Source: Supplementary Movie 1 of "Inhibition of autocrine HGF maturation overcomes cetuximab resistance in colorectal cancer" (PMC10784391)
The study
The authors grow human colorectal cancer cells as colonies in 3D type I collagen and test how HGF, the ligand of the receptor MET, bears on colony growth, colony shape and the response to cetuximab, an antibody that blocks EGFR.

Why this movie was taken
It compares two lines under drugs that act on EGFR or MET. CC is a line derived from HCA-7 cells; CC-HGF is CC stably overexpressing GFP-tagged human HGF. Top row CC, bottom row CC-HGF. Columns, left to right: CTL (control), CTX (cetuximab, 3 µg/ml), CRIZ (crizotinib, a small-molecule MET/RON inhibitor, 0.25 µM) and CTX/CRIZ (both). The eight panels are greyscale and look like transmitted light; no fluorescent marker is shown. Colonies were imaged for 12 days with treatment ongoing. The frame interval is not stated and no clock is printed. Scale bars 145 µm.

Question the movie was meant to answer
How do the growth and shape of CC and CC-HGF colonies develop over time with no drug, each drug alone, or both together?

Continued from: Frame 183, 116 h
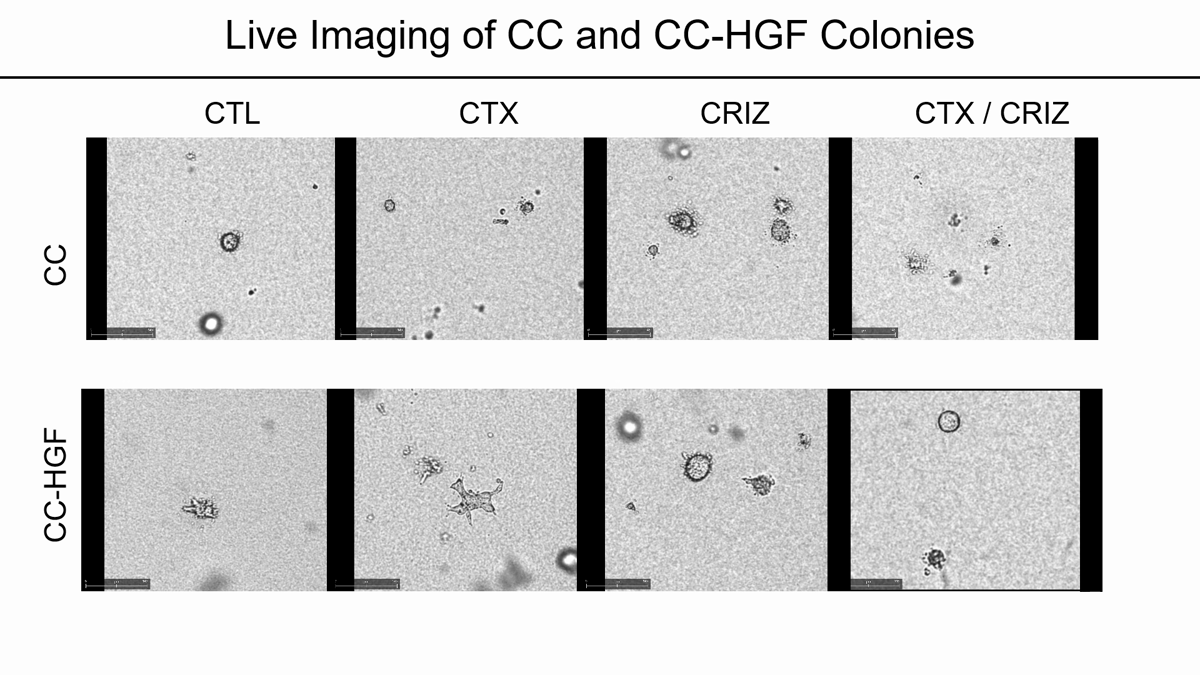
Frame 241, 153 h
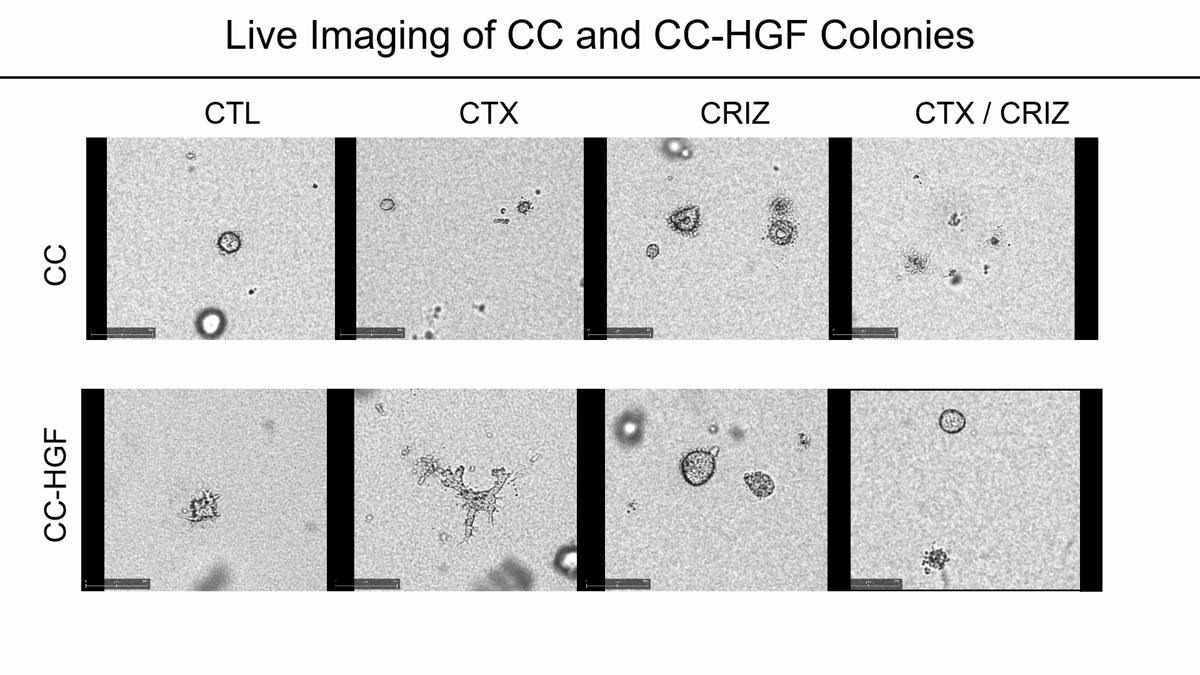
The cetuximab-treated CC-HGF colony is now invading the collagen by extending multicellular arms. Its underside points consolidate from about 134 h into one thick, lumpy arm, taking the colony to roughly 165 µm from top to bottom. An upper arm reaches toward the knobbly neighbour, though contact is uncertain. A long, thin process opposite, clearest at 141 h, is later replaced by small bodies, probably shed cells or fragments. Cells probably follow paths opened by traction and proteolysis, with MET signalling sustaining them despite EGFR blockade. Untreated CC-HGF withdraws its arm by 127 h, leaving small bodies at the old tip, and stays compact and squarish with short corner spikes.

Under crizotinib, the CC-HGF oval grows to about 85 µm, keeping only a rim knob, while its neighbour loses its tapered process and smooths. This strengthens the case for MET/RON sustaining arms. The small angular cell fragments, probably dying.

Crizotinib-treated CC colonies diverge: three enlarge, but the body that had opened into a crescent is a closed ring at 133 h and a dark, granular clump by 135 h, probably death or rupture of a small cyst. Untreated CC expands smoothly to about 55 µm. CC under cetuximab barely grows. Under both drugs the smooth CC-HGF ring still widens, from about 56 to 63 µm, so that colony keeps growing.

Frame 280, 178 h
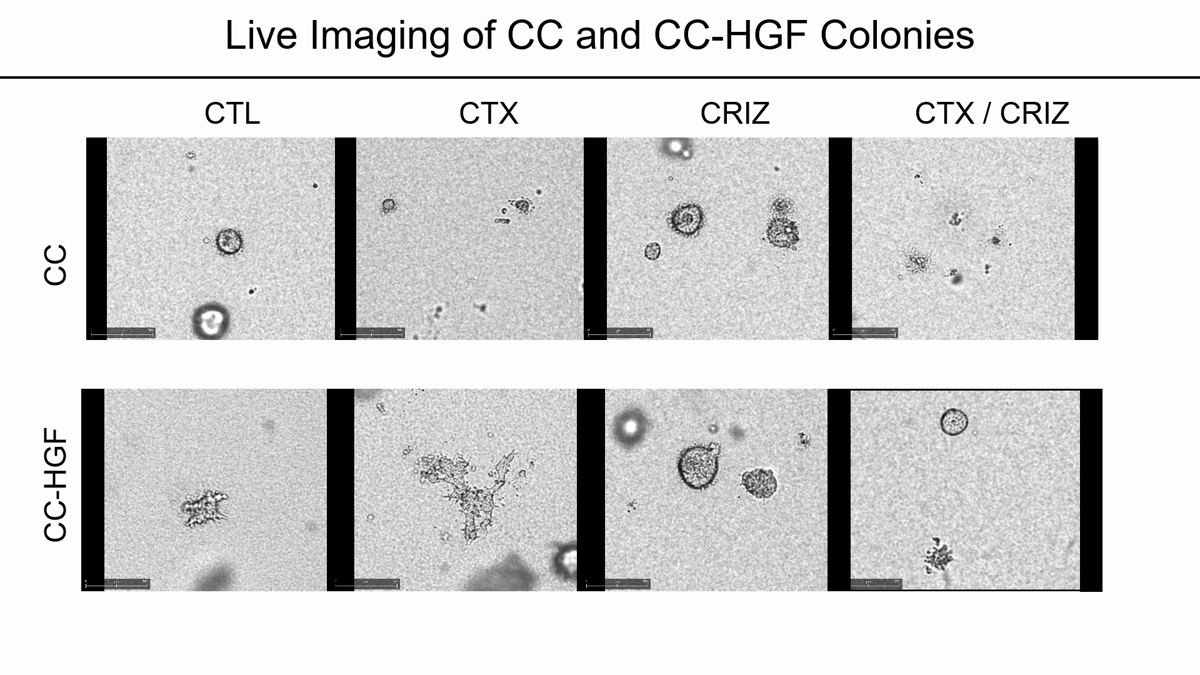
The cetuximab-treated CC-HGF colony is joining a neighbour while adding branches. Its upper arm meets the knobbly cluster by about 162-166 h, and the two then look like one broad, lobed mass. The lower arm stays a thick granular column, and a thinner branch grows beside it with small side processes of its own, a clear gap remaining between them. Side spikes visible from 157 to 173 h shorten again, while the other upper arm lengthens, with small bodies beyond its tip that may be detached cells or fragments. Leading cells probably open paths that followers occupy, sustained by MET despite EGFR blockade. Untreated CC-HGF elongates steadily from roughly 70 to 105 µm, with lobed, pointed ends.

Under crizotinib, the CC-HGF oval reaches about 95-100 µm and its neighbour rounds up, both without arms, so growth and branching remain separable.

Untreated and one crizotinib-treated CC colony are round with an inner ring, possibly a lumen, although focus could contribute. CC under cetuximab stays small, and one smooth body there begins to gather granules at its edge by 178 h. In the combination, the smooth CC-HGF ring still widens slightly, to about 67 µm, while the granular body gains a dark knob by 159 h and becomes knobbier, probably through blebbing or shedding.

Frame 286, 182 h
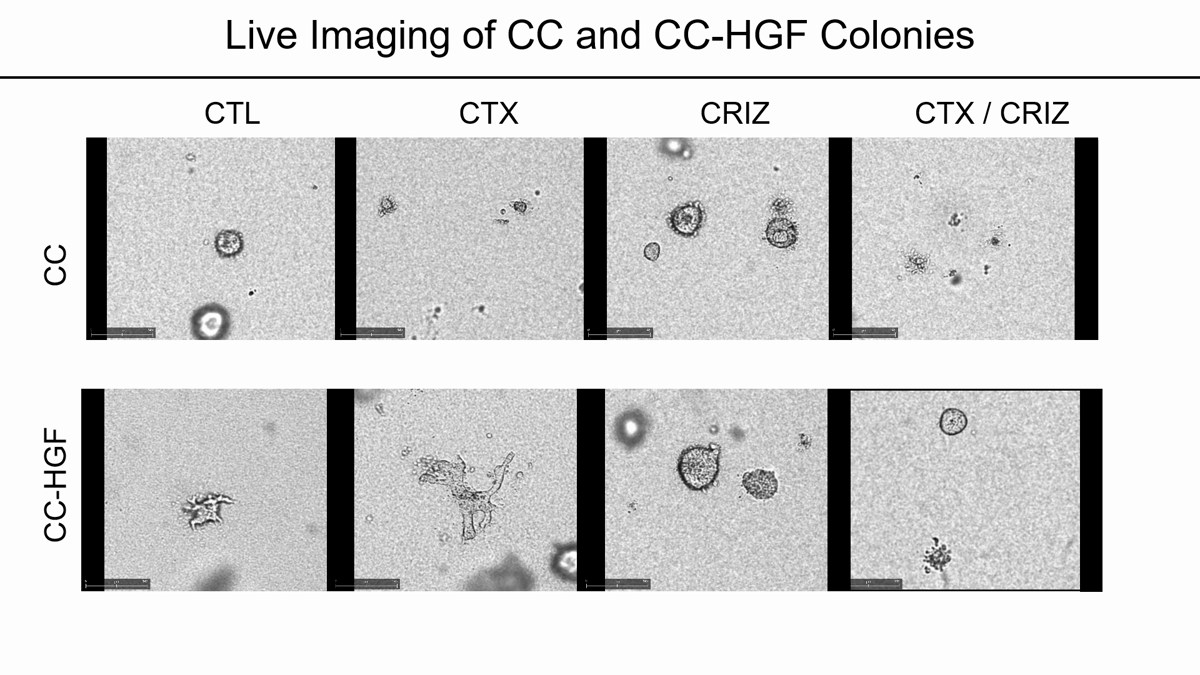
Untreated CC-HGF cells are again putting their effort into protrusion. The corner of the colony that had a short lobe at 178 h now bears a longer tapering arm, and the body between the corner spikes looks more indented, while total span rises only slightly, to about 115 µm. This is probably actin-driven extension with traction on collagen, redistributing cells rather than adding many.

Under cetuximab, the branched CC-HGF colony keeps its reach. Its lower arm now reads as a smooth-sided column with two clear edges, separate from the shorter, forked branch beside it, and the knobbly neighbour looks flatter, with a new fine point. A slight focus change across the panels explains much of the lost granularity, so the cells have not necessarily thinned. Two parallel arms that keep a gap suggest each follows its own track in the collagen.

The CC inner rings also change quickly: the untreated one breaks into bright patches while another crizotinib-treated colony gains a compartment, so lumens remain unproven. Crizotinib-treated CC-HGF stays armless, and the combination panels show no clear change over this short step, the smooth ring holding near 67 µm.

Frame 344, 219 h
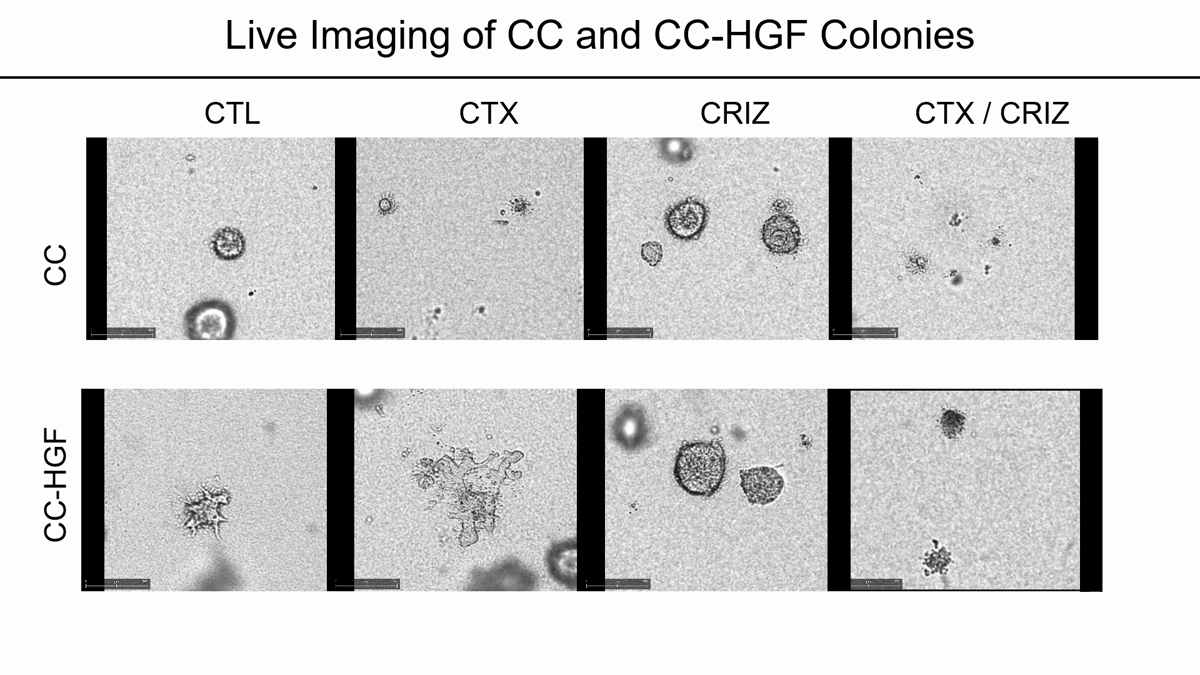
Under both drugs, the CC-HGF ring that had grown to about 70 µm collapses between consecutive images at about 184 and 185 h into a smaller, dark, granular mass and never recovers. Its neighbour keeps its appearance, so focus alone is unlikely. Probably its cells died, or a fluid-filled cyst ruptured, after growing about as large as the untreated CC colony. A CC ring under crizotinib alone darkened just as abruptly by 135 h, so such a collapse need not require both drugs.

Under cetuximab, one CC cluster also breaks up, loosening at 197 h and scattering into a starburst of dark particles by about 210 h, which suggests delayed death rather than simple stasis; the other CC body stays small with debris around it. CC-HGF cells there progressively occupy the gaps between their arms. By 200 h the colony's centre is dense and granular, and by 219 h the lower and upper arms end in rounded lobes. Followers are probably filling the network by migration and division sustained by MET. Untreated CC-HGF thickens and bears short spikes around its edge, without comparable branching.

Crizotinib-treated CC-HGF expands to roughly 120-130 µm, absorbing or losing its rim knob, while its neighbour gains a fine point at the end but no arm. Crizotinib-treated CC colonies grow to about 90-100 µm, and untreated CC to nearly 80 µm, all rounded.

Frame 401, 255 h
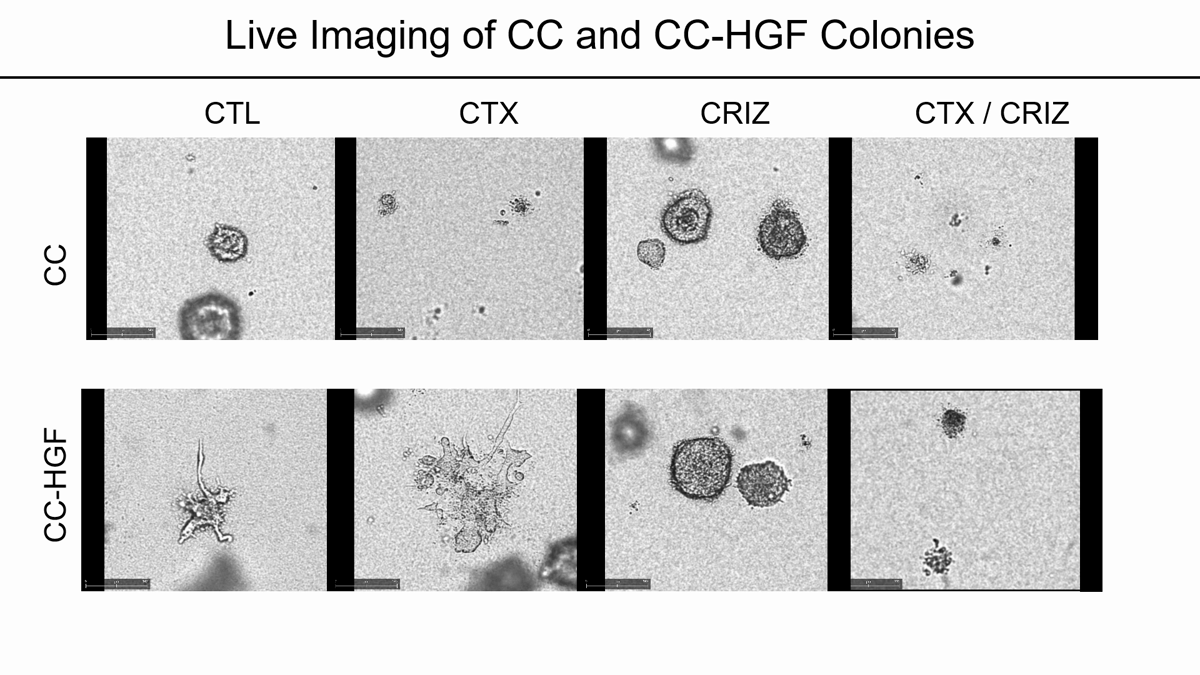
CC-HGF cells with active MET signalling have begun long-range invasion. The untreated colony pushes out one process that is a short stub by about 226 h, lengthens rapidly from 240 h and reaches about 130 µm by 255 h, its tip briefly bending back at 247 h, while blunt-ended arms splay out on the opposite side. Its branching was therefore delayed rather than absent, and does not require EGFR blockade. Under cetuximab, a blunt branch of the established network thins and straightens by 240 h, then reaches at least 150 µm, leaving the field by 255 h, with finer spikes around the margin. Each is probably a leader cell or narrow cell chain pulling on aligned collagen with actin and integrins, perhaps aided by proteolysis, but nuclei are not resolved. The lower arm's end swells into a smooth, round lobe about 55 µm across.

Under crizotinib, the two CC-HGF bodies keep enlarging, to about 145 and 120 µm, and nearly touch without sending out arms. This further separates growth from MET/RON-supported branching. Crizotinib-treated CC colonies reach about 110-120 µm and untreated CC about 90 µm, compact and with inner compartments still changing. CC under cetuximab stays small or fragmented, and the collapsed and granular combination bodies show no recovery.

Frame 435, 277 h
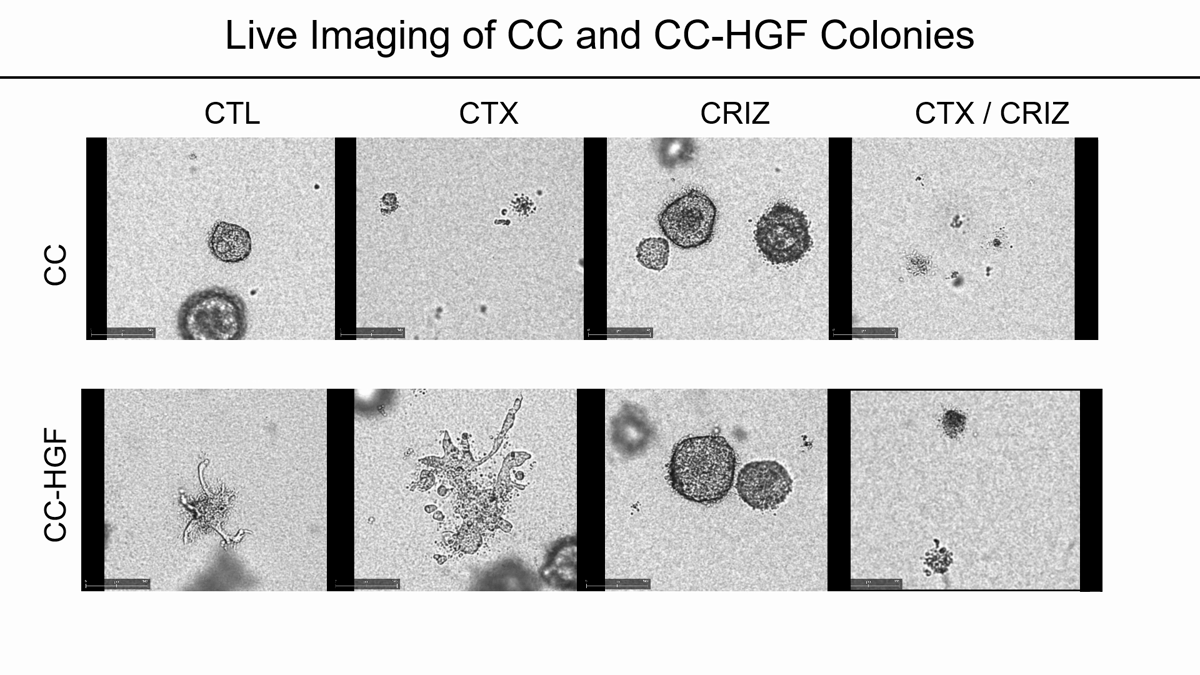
Cetuximab-treated CC-HGF cells are turning their thin invasive strand into a more substantial arm. Its fine tip pulls back into view by 261 h and advances again to the edge of the field by about 270 h, while swellings appear along it and it thickens into a lumpy, segmented cord. Followers have probably entered the leader's track, or cells in it have divided, with MET sustaining them despite EGFR blockade. The smooth lobe on the lower arm breaks into a fringe of spikes from 261 to 273 h, so a rounded end can become an invasive front again. Sharper edges and many rounded bodies from 275 h coincide with a focus shift, so they do not establish fragmentation or rounding.

Untreated CC-HGF loses the fine tip of its long process by 259 h and draws it back from about 130 to 85 µm, mostly before 270 h, leaving a hooked tip. Over the same hours one arm on the opposite side lengthens by about 40 µm, so the colony redistributes its reach, probably as adhesions release at one pole and hold at another.

Under crizotinib, the CC-HGF bodies enlarge slightly and the smaller one loses its points, still without arms. CC colonies there keep growing and two now nearly touch. Untreated CC stays round, but its inner ring vanishes with focus, so a lumen remains unproven. CC under cetuximab and both combination panels show no recovery.

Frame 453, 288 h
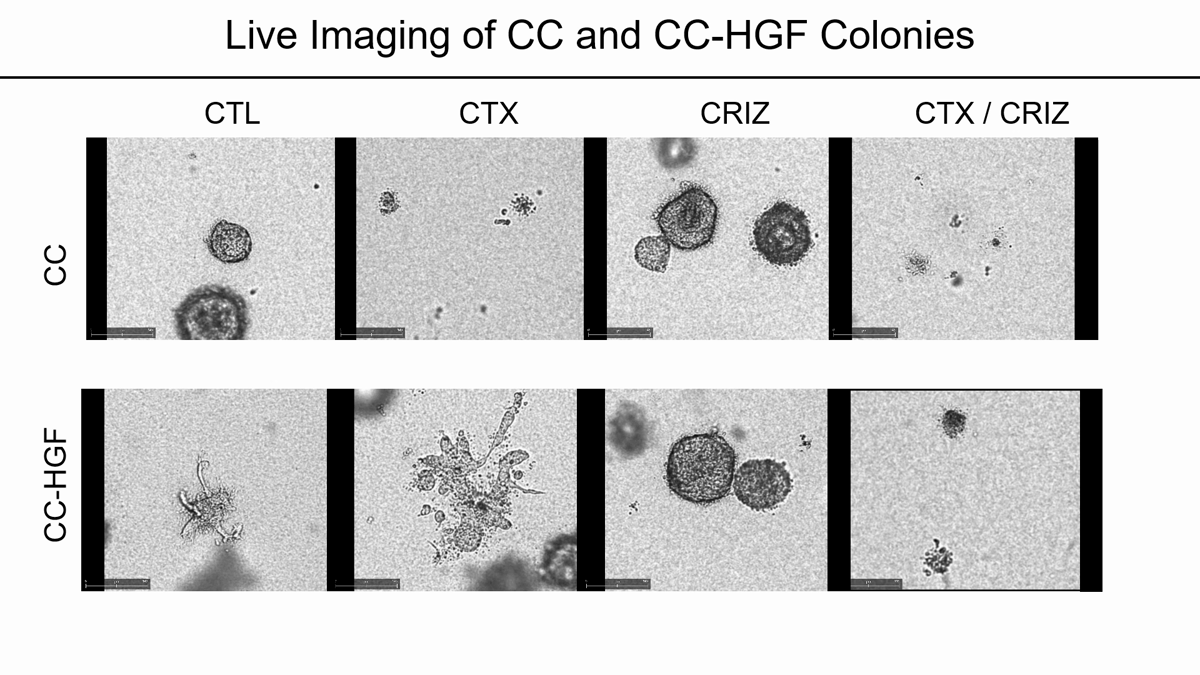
Cetuximab-treated CC-HGF cells are still starting new invasive arms on day 12. A side point on the flank of the network sharpens from about 282 h and by 288 h is a fine, tapered process roughly 70 µm long, probably an actin-driven leader protrusion sustained by MET. The older cord keeps its reach and becomes more beaded, consistent with cells filling it, though nuclei are unresolved. The central dark patch at 288 h could be cell crowding or focus. Untreated CC-HGF keeps its hooked process and reshapes its short arms, with no further steady withdrawal.

Under crizotinib, the two CC-HGF bodies, about 160 and 135 µm across, come into contact but keep separate outlines and no arms. Two CC colonies also touch, and the larger becomes angular toward its neighbour, perhaps through adhesion and contractile pull; fusion is not shown. The two largest CC colonies there are about 140 µm across, so MET/RON inhibition has not stunted CC.

Untreated CC stays round at about 100 µm, while CC under cetuximab and both combination panels show no recovery. In these few colonies, EGFR blockade alone stunts CC but not CC-HGF, and CC-HGF branching fails with MET/RON inhibited. With both blocked CC fails early, whereas one CC-HGF colony grew for about 184 h before collapsing, so the combination's failure there was late.

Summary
Single colorectal cancer cells in collagen must survive, divide and stay attached to build colonies. EGFR signalling probably drives CC growth; secreted HGF acting through MET gives CC-HGF cells a second route and a motile programme. At 0 h cells were sparse. CC-HGF cells stretched within hours, but the untreated one rounded up by 10 h and probably divided at 31-35 h. By 78 h untreated CC was smooth and CC-HGF lumpy. Under cetuximab, a CC-HGF colony formed lasting arms from 94-99 h, met its neighbour by about 162-166 h and remained branched at 288 h. Untreated CC-HGF branched clearly later: a process that appeared by about 226 h reached 130 µm at 255 h, then partly withdrew. Crizotinib-treated CC-HGF grew into compact bodies about 160 and 135 µm across by 288 h. CC grew round to about 100 µm untreated and to about 140 µm in the two largest crizotinib colonies, though one crizotinib-treated CC body collapsed by 135 h. Under cetuximab CC stayed small, and one cluster scattered into dark particles at 197-210 h. Under both drugs CC deteriorated early, while one CC-HGF ring grew steadily from about 30 to 70 µm, then collapsed between images at about 184 and 185 h.

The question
The movie answers this partly: the contrasts are clear, but each rests on a few colonies. Untreated CC grew smooth and round; untreated CC-HGF became spiky and branched (116, 182, 288 h). Cetuximab alone stunted CC, whereas CC-HGF grew and branched extensively (116-288 h), although blurred CC-HGF colonies at other depths there look rounder, so branching may not be uniform. Crizotinib alone left both lines growing but kept CC-HGF rounded and armless, with only transient points (104-116, 219 h). Both drugs left CC as small debris-like bodies from the first days. They did not stop one CC-HGF colony until about 184 h; its neighbour turned granular after 78 h, and neither recovered. This fits HGF-MET bypassing EGFR blockade and driving branching, and earlier work in which added HGF protected CC from cetuximab and crizotinib removed that protection (PMC6407678). The movie itself does not show pathway activity, separate MET from RON, or establish lumens or cell death.

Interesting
1. Cetuximab-treated CC-HGF branched earlier and more extensively than untreated CC-HGF. EGFR signalling might restrain HGF-driven invasion, but joining neighbours or chance could explain it. Confidence is low. Measure arms in many isolated colonies, with HGF dose matched and EGFR and MET phosphorylation assayed.

2. Under both drugs, a smooth CC-HGF ring kept pace in size with untreated CC for about 184 h, then collapsed within one imaging step of roughly 2 h. A CC ring under crizotinib alone darkened as suddenly between 133 and 135 h. Cysts may have ruptured, or cells may have failed together; crizotinib is common to both, but two cases cannot assign a cause. The collapses are fairly certain, their cause is not. Image membranes, a caspase reporter and a fluid dye, count such collapses in all arms, and wash out each drug to test recovery.

3. Under cetuximab, a thin CC-HGF strand became a beaded cord after 255 h, while the untreated process partly withdrew as an arm on the opposite side lengthened by about 40 µm. Followers entering a track may stabilise it. Confidence is moderate for thickening, low for mechanism. Track nuclei and collagen, ablate leaders, and inhibit division or proteases separately.

